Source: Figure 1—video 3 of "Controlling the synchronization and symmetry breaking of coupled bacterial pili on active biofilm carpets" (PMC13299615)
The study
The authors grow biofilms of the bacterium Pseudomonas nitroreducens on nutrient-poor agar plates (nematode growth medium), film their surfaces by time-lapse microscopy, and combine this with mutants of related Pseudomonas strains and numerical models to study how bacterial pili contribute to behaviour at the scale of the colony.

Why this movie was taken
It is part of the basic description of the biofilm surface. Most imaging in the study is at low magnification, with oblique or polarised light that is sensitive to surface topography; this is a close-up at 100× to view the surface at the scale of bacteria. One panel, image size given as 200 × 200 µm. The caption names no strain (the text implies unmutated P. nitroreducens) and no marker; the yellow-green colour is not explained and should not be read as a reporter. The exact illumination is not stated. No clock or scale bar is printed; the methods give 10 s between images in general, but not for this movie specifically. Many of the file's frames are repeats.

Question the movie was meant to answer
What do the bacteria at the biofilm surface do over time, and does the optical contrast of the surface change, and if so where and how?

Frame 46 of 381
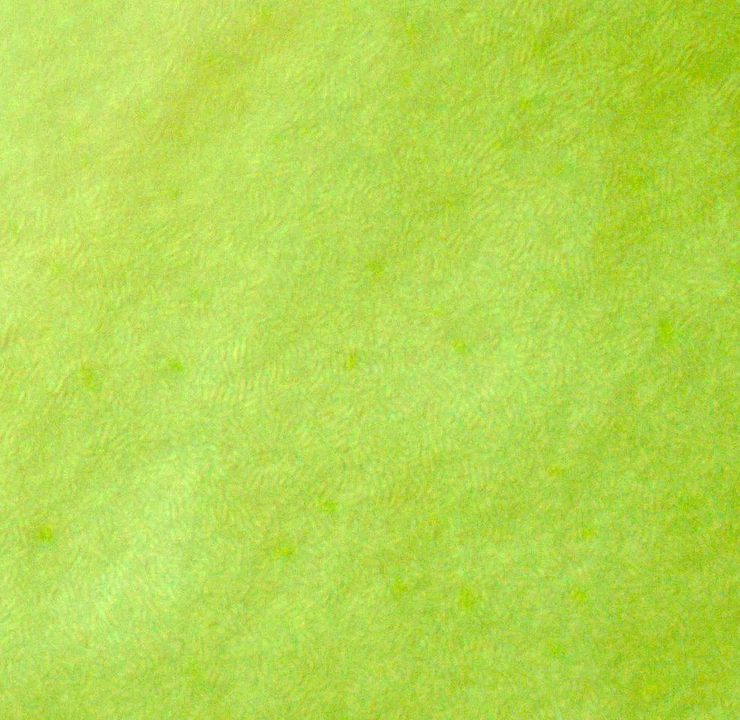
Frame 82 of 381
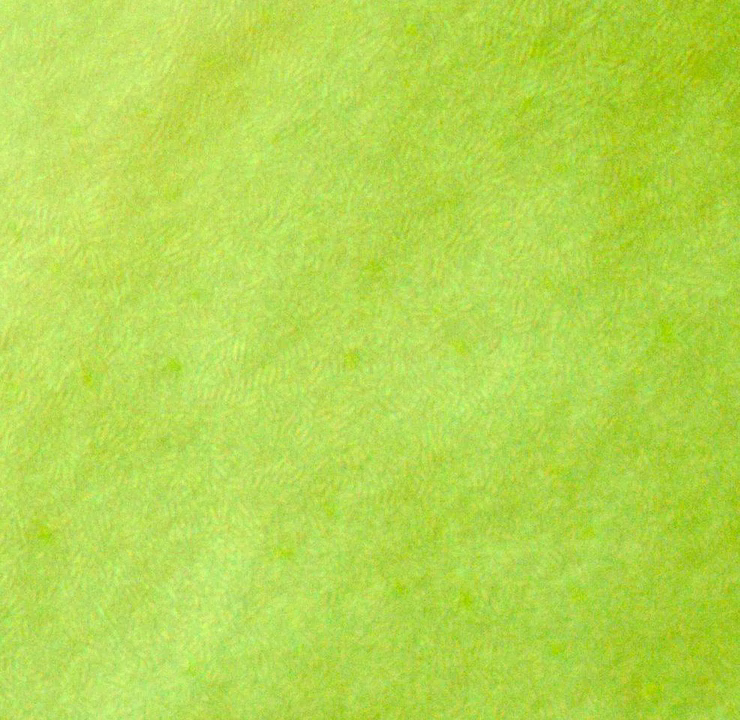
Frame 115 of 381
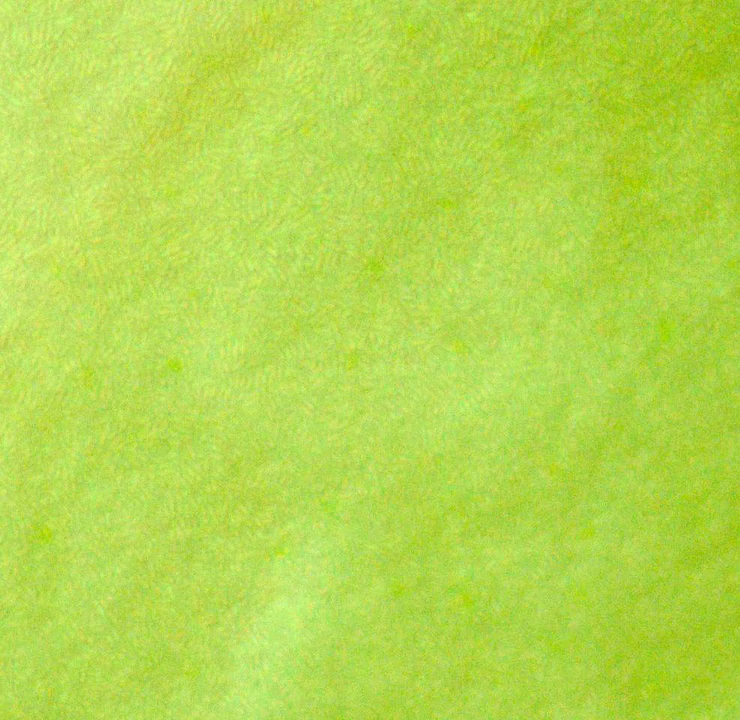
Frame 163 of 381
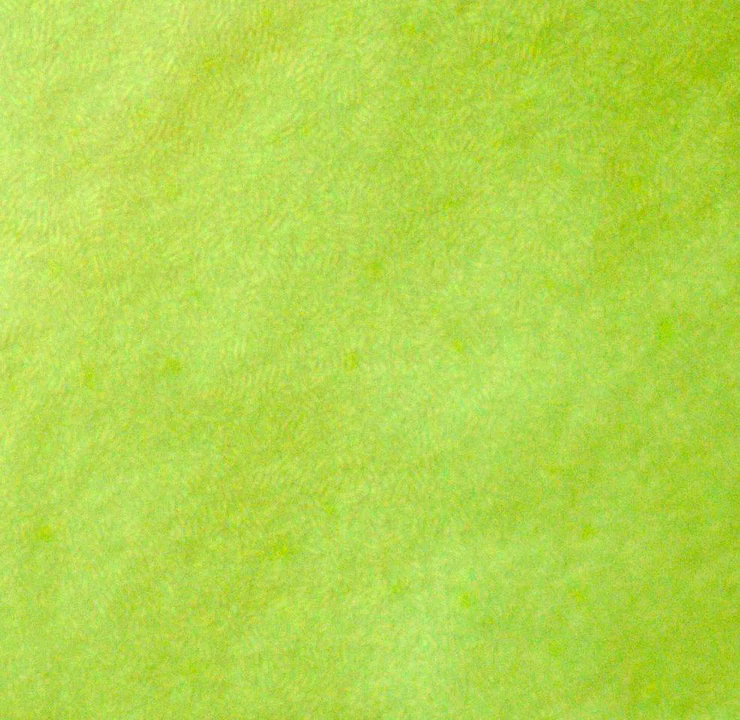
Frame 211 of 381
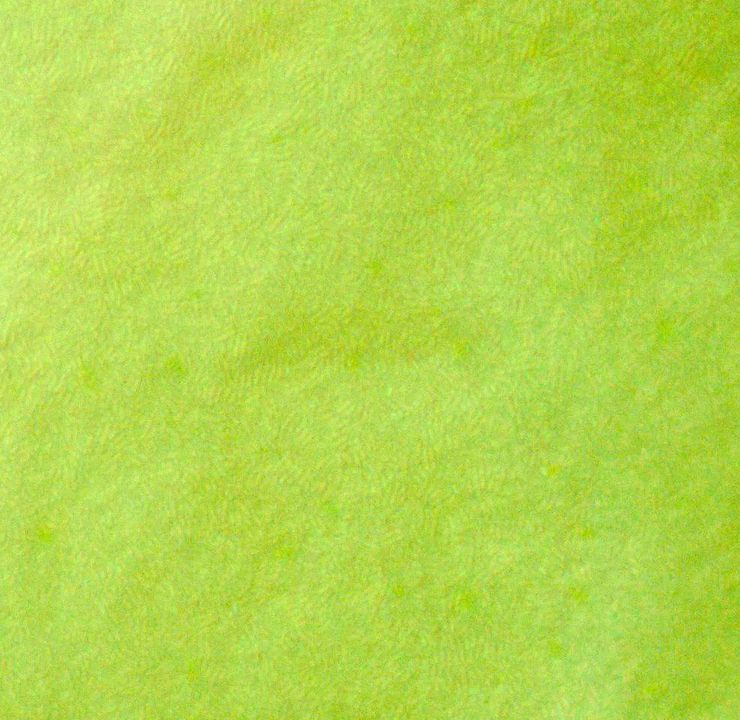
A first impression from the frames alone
Rods shift forward by a fraction of a micrometre as the front passes, then return. The notes measure a shift of about 0.2-0.35 µm in the local travel direction, in bright and dull parts alike, with no lasting transport. A shift whose direction rotates with the front is hard to explain by stage drift. It gives a mechanical sign: cells move or lean toward the side the front is moving to, as if pulled or tipped by cells ahead, or pushed from behind. The driver is not visible, and a change of surface angle could mimic a sub-micrometre shift.

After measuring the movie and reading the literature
Biofilm cells nod forward as a wave passes
As a surface wave crosses this bacterial film, the image of the cell layer shifts about a third of a micrometre in the direction the wave is travelling, whichever direction that is, and then returns to within about a tenth of a micrometre of where it started.

When a wave crosses the surface of this Pseudomonas nitroreducens biofilm, the layer of rods does not only look brighter or duller. Its image shifts, briefly, the way the wave is going.

The movie holds 127 different images, each shown three times, and one passage of one curved front. In every small window I measured the shift of the bacterial texture. With no selection by brightness, and with each window left out of its own travel-direction fit, 141 of 143 windows shift forward and 139 lie within 45° of travel; the median is 0.35 µm. The four misses sit at the left edge or pivot. At the front 139 of 143 exceed 0.2 µm; none of 397 quiet-time samples do. A second method gave 54 of 54 forward, 0.31 µm out and 0.35 µm back, leaving -0.03 µm along the axis and 0.11 µm in absolute size. The first reader's 0.2-0.35 µm is slightly low but right in kind.

Lighting was the main worry. Brightness follows a fixed image axis (89% of variance), while the shift has the same size in all directions. In the 26 windows where brightness hardly changes, all 26 are forward. Static texture relit with the real front gives almost no apparent motion. Drift fails too: without drift removal 75 of 75 windows are forward.

In video 6, 55 of 55 windows are forward, median 0.36 µm, and single rods bow and return. That wave has one main heading, so the direction test rests on the main movie. Videos 4 and 5 were not usable.

The cause is untested. Shift and tilt-like contrast rise and fall nearly together, suggesting one event: leaning, being drawn forward, or bending of the layer. Texture sharpness also changes at the front, and refraction through a deep fluid layer is not excluded. If the authors' sketch, with the surface higher ahead, is right, plain bending should swing the top backward; that would favour pulling, but no height was measured and the lamp side is unknown.

The source paper already says this movie shows bacterial displacement, but neither its text nor the figures I opened measure its direction, size or return. The cited P. aeruginosa wave study could not be opened. This is a quantified new case of a known kind.

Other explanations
1. Stage or gel drift: excluded; the pulse is local, windows differ in direction at one moment, and it is unchanged without drift removal, 75 of 75 forward. <1%.
2. Shading bias along a fixed light axis: excluded; full size in 26 of 26 neutral windows, no dependence on direction, null relighting controls. <2%.
3. Refraction through a tilting fluid or slime layer: not excluded, since it too follows travel direction. A slope of 0.1 over 1 µm of fluid shifts the image only about 0.03 µm, so about 10 µm of clear fluid or steeper slopes would be needed (inference). About 18%.
4. Change of cell appearance with focus: texture sharpness changes with opposite sign in bright and dull parts while the shift keeps its sense. About 5%.
Within real motion, passive bending (top swings by height times slope) takes about 30 of the 75 points. In the authors' sketch the surface is higher ahead of the front; bending would then swing the top backward, against the data, unless the slope is the other way. Lamp side here is unknown, so this is not decided.

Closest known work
Nearest opened: PMC13299615, the source paper. Same: this very movie, displacement stated in words, contrast depending on travel direction, a model with displacement U. Left as new: measured direction (forward), size (about 0.36 µm), independence from light axis, return. Liu et al. 2024a (pili-driven spiral waves in P. aeruginosa) and Xu et al. 2023, cited there: searched by topic, not found in the open collection, not opened; they may hold displacement measurements, so novelty is limited to what I could read. PMC3459850 (Myxococcus rippling; search abstract only, not opened): travelling bands of reversing motile cells, not attached cells that return.

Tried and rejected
Drift and fixed-axis shading (rejected). One linear relation, brightness = fixed axis times displacement, over all windows and times explains only 57%, against 89% at displacement peaks. Brightness-selected windows gave 97 of 97; the unselected count is lower, 141 of 143 forward and 139 within 45°, and is the one kept. Divergence and curl (rms 0.005 and 0.003) not interpreted: the curl is not small, so a pure gradient field, as bending predicts, was neither shown nor refuted. Video 4 failed. A first cross-correlation crashed (redone); a first quiet-time control returned no valid median (redone).

